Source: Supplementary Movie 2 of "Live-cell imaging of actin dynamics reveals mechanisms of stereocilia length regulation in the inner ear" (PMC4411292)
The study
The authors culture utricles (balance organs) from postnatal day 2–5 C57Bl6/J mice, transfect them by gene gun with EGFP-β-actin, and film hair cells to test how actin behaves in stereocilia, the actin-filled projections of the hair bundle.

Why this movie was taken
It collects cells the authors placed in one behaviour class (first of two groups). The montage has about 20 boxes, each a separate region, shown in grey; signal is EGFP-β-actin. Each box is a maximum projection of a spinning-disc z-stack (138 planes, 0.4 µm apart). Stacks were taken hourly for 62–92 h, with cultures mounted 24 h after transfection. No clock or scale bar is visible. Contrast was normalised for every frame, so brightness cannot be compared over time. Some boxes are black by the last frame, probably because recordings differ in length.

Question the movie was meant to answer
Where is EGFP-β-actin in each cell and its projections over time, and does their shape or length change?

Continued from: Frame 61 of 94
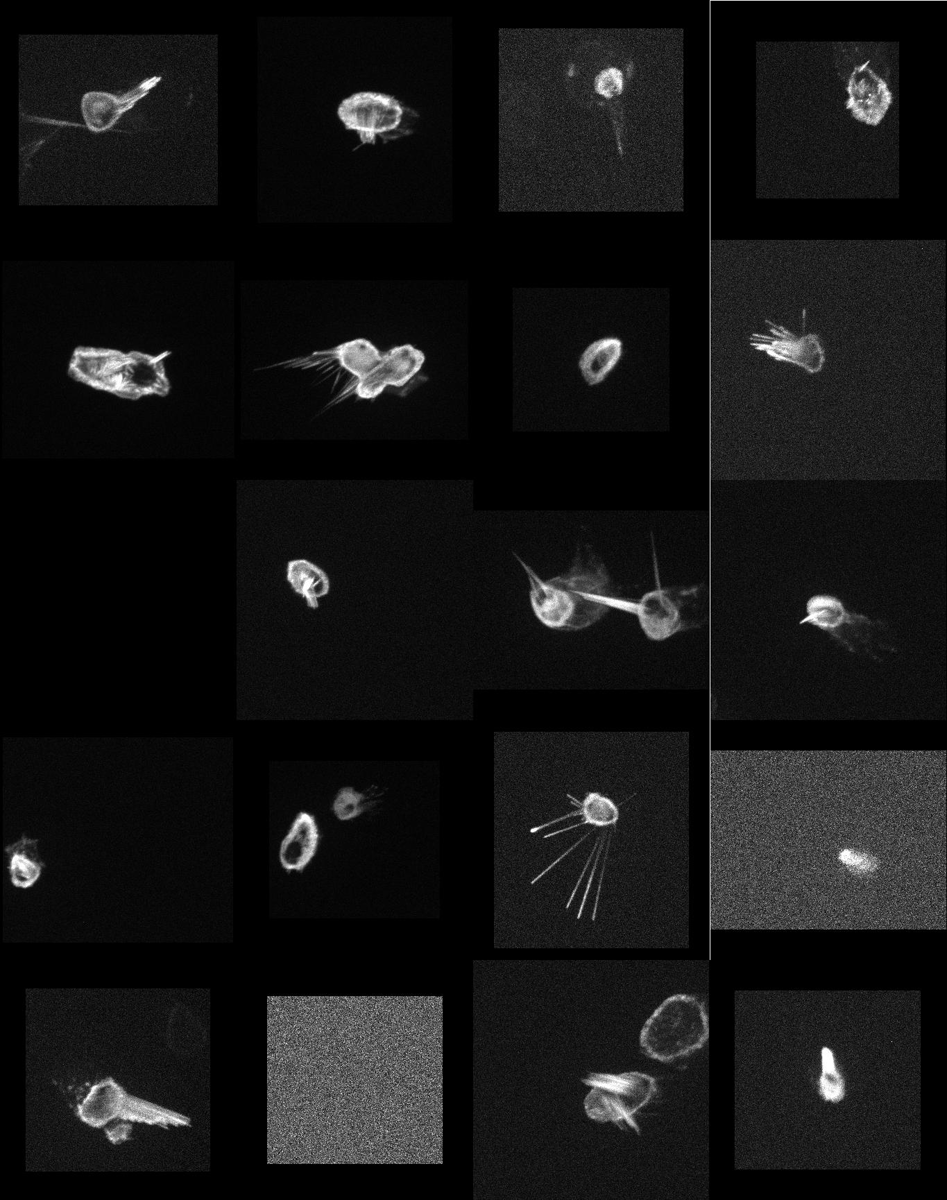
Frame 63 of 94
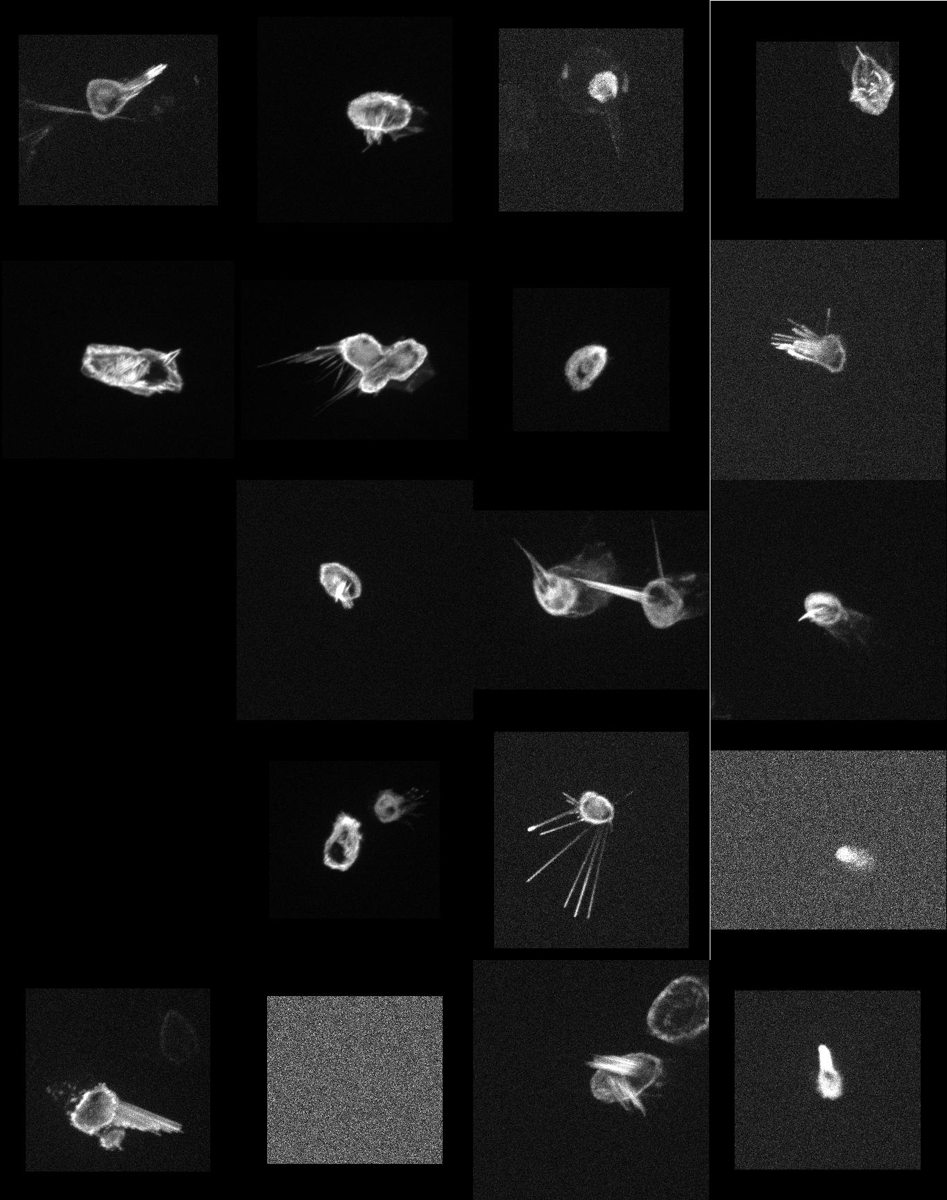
Cortical and short surface actin keeps rearranging over these two hours, while the long stereocilia-like processes hold their length. In the elongated cell beside the faint cell with trailing strands, the actin-poor centre is invaded at one end by oblique bars, leaving a smaller dark zone. Cortical filaments may be bundling there, or surface folds may be turning into view. The small oval ring's central slit also fills with texture, which fits the same alternatives.

The oval cell's marginal spike reaches further and its interior puncta now look like short rods, so the spike is sustained; protrusion and tilting both remain possible. The narrow tuft loosens into separate prongs, showing that its gathering was reversible.

One ring-like cell's thin trailing process fades as faint outlines sharpen around it, more likely a change of depth than depolymerisation. Another region goes blank within an hour, probably because its recording ended, so it says nothing about the cell's fate.

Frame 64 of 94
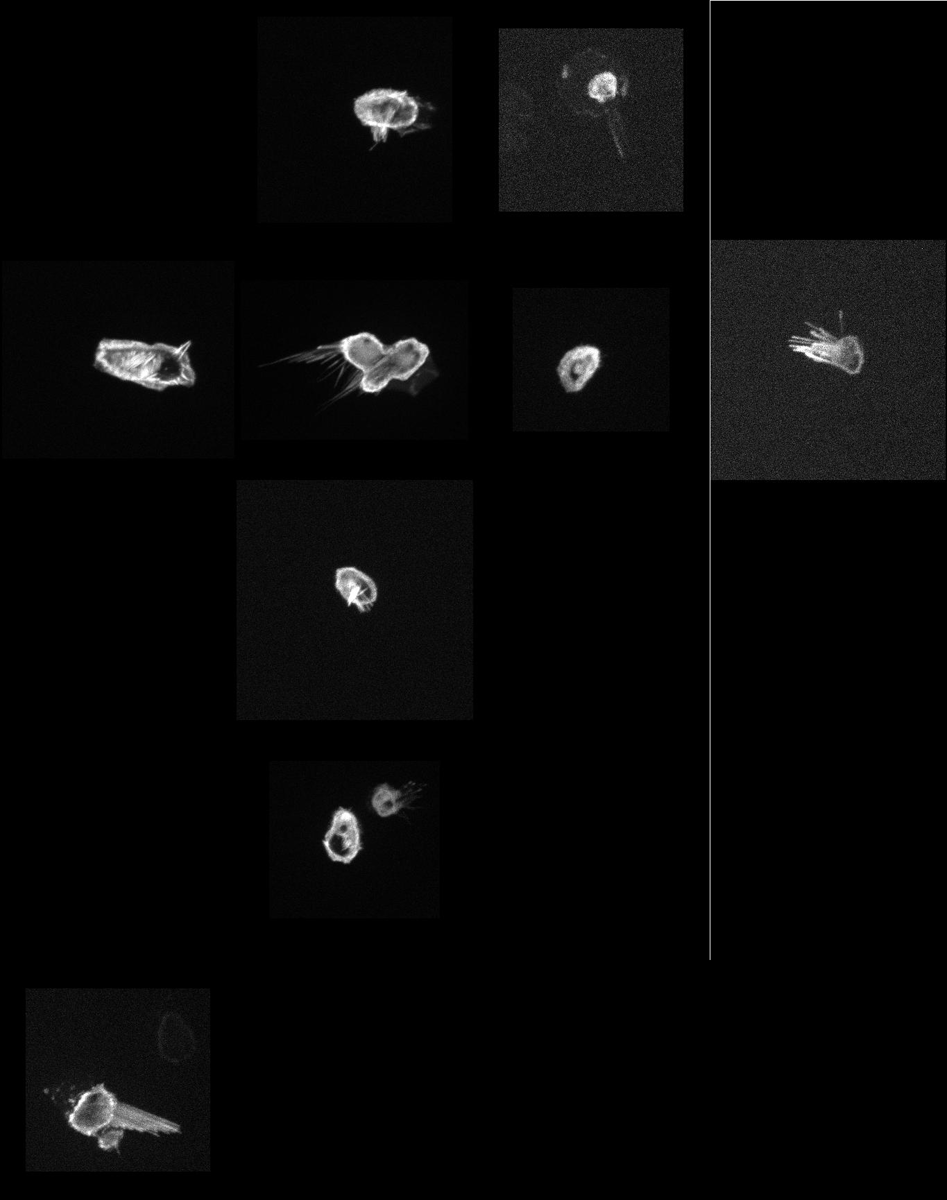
About half the cells, including the paired tapered spikes, the multi-stranded slender processes and the spiny cell, leave the record together within one hour. Their regions go fully black at about 63 h, so their recordings have almost certainly ended, and this says nothing about survival. In their last view the long processes were still extended, and the farther of the paired cells carried a spike several times longer than the short projection it had at 18 h. That is net elongation, not just persistence of a finished core.

In the remaining cells, the large hair bundle keeps its length while cortical actin shifts modestly. The elongated cell's invading bars give way to a more open rim, with a small actin-poor spot at that end, so the filling was short-lived; unbundling or surface folds turning could explain it. The narrow tuft fans out a little further. The ring-like cell's thin trailing process becomes clear again within the hour, strengthening the case that its fading was a depth change, not depolymerisation.

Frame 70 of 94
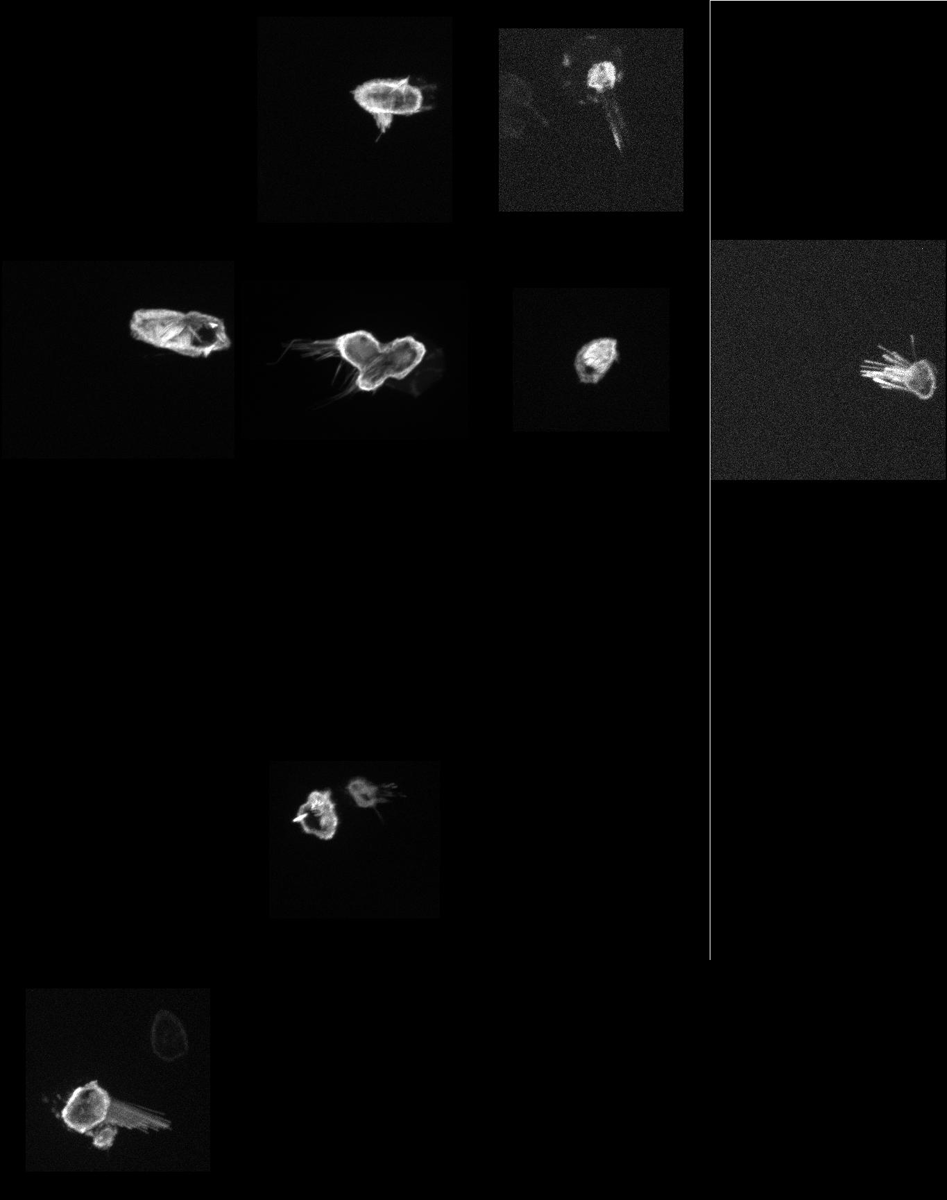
Stereocilia-like processes largely persist over these six hours, while one cell extends its young bundle and cortical actin keeps remodelling. The rounded cell's marginal strands gather into a narrow tuft standing off the apex and reaching slightly further, with a faint cell body trailing the other way, as in a hair cell seen from the side; the apex also narrows, so tilt helps show it.

In the ring-like cell, the thin trailing process resolves into two strands of similar reach, and its far end becomes the strongest part, rising from about a quarter to two-thirds of the apical signal while the mid-shaft changes little. EGFP-β-actin may be entering at the barbed-end tips, but part of this process was lost to depth earlier, so a tip coming back into the imaged slab is just as plausible. The large bundle's strands separate without clear shortening. One of the lobed cell's bundles bends and reaches less far in the last two hours, more likely from splaying or tilting than lost filament.

The elongated cell beside the faint cell with strands rounds up, from an oval to nearly as wide as long, and a marginal spike that appears within about two hours persists, through protrusion or a surface fold turning edge-on. The rough-edged cell's corner spike shortens and its dark gap narrows, so that spike was reversible. The fan of rods opens around one thicker strand before its region goes fully black, probably because the recording ended.

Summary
Hair cells build stereocilia on parallel, crosslinked actin cores, lengthening them by adding actin at the tips. The movie shows this construction: bundles labelled along their shafts extend over days while cortical actin reorganises around them. It is most likely the first group the authors called "stereociliogenesis": the companion movie is named group 2 and includes one of the same cell pairs.

At 0–18 h, EGFP-β-actin became clearer in weak cells, one elongated cell's single process vanished by about 9 h, and a round cell grew short prongs that gathered into a tuft. From 18 to 45 h, one of two paired hair cells extended a short projection about threefold and raised a second spike; another cell's converging ribs became a projecting bundle, and the lobed cell grew a second fan. From about 45 h, a cortical cell put out a spike that became a tuft. Losses near 44 and 55 h were mostly depth changes. About half the recordings ended after 62 h, and seven more after 68–72 h. To the end at 93 h only two cells remained: one carried a clear bundle with a trailing cell body, and the rough-edged cell had a narrower apex with spikes beside its actin-poor spot.

Stable cores with actin entering at tips are known from other work [PMC12215623]; the elongation here fits that, but the movie does not show where subunits enter.

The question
The movie answers this largely. EGFP-β-actin is in stereocilia along much of their length, cortical rings, transverse cables and short prongs, with fainter bodies in some cells (frames 1, 19, 38, 56). Many bundles lengthen. The process below the small ring-like apex reaches about 1.5 times further from the ring's centre by frame 55 than at frame 5, with the ring nearly unchanged. The bundle on the cell crossed by a neighbour's strands reaches about 1.6 times further between frames 19 and 63. The large bundle gains over a third from frame 10 to 38, rises a little more, then levels off by frames 56–70. One slender process stays constant from frame 35 to 63. The clearest shortening is the single process lost by frame 10; another long process shortened ambiguously in frames 25–38. Unchanged rings argue against tilt alone in the best cases, but projection prevents exact lengths and per-frame normalisation prevents actin amounts.

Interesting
1. Stereocilia lengthen at different rates, even in one cell: one slender process holds its reach while another gains about a fifth between frames 19 and 63. In the authors' steady-state movie many cells label mainly as tip dots, whereas here whole shafts are labelled, as expected if the cores are being built. I am fairly sure of the growth, less of the site of addition. Photoconvertible actin would test it.

2. In the elongated, rough-edged cell an actin-poor spot deepens and moves from mid-apex toward one end at about 24–34 h, and rods then gather round it as the apex shortens by about a quarter. Differentiating cochlear hair cells move their cilium off-centre, its actin-sparse site is the fonticulus, and nearby microvilli thicken [PMC13739671]. This cell, and perhaps other ringed cells with bars and spikes, may be becoming a hair cell. I am confident of the movement, not of the identity. Markers for the cilium and for hair cells would test it.

3. Bundles loosen without obvious shortening: the lobed cell's bundle splays by 14–18 h and the large bundle's strands separate by 69 h. Links between stereocilia may be immature, or weaken in culture or after transfection. I am moderately sure of the splaying, less of its cause. Link-protein staining and untransfected controls would test it.

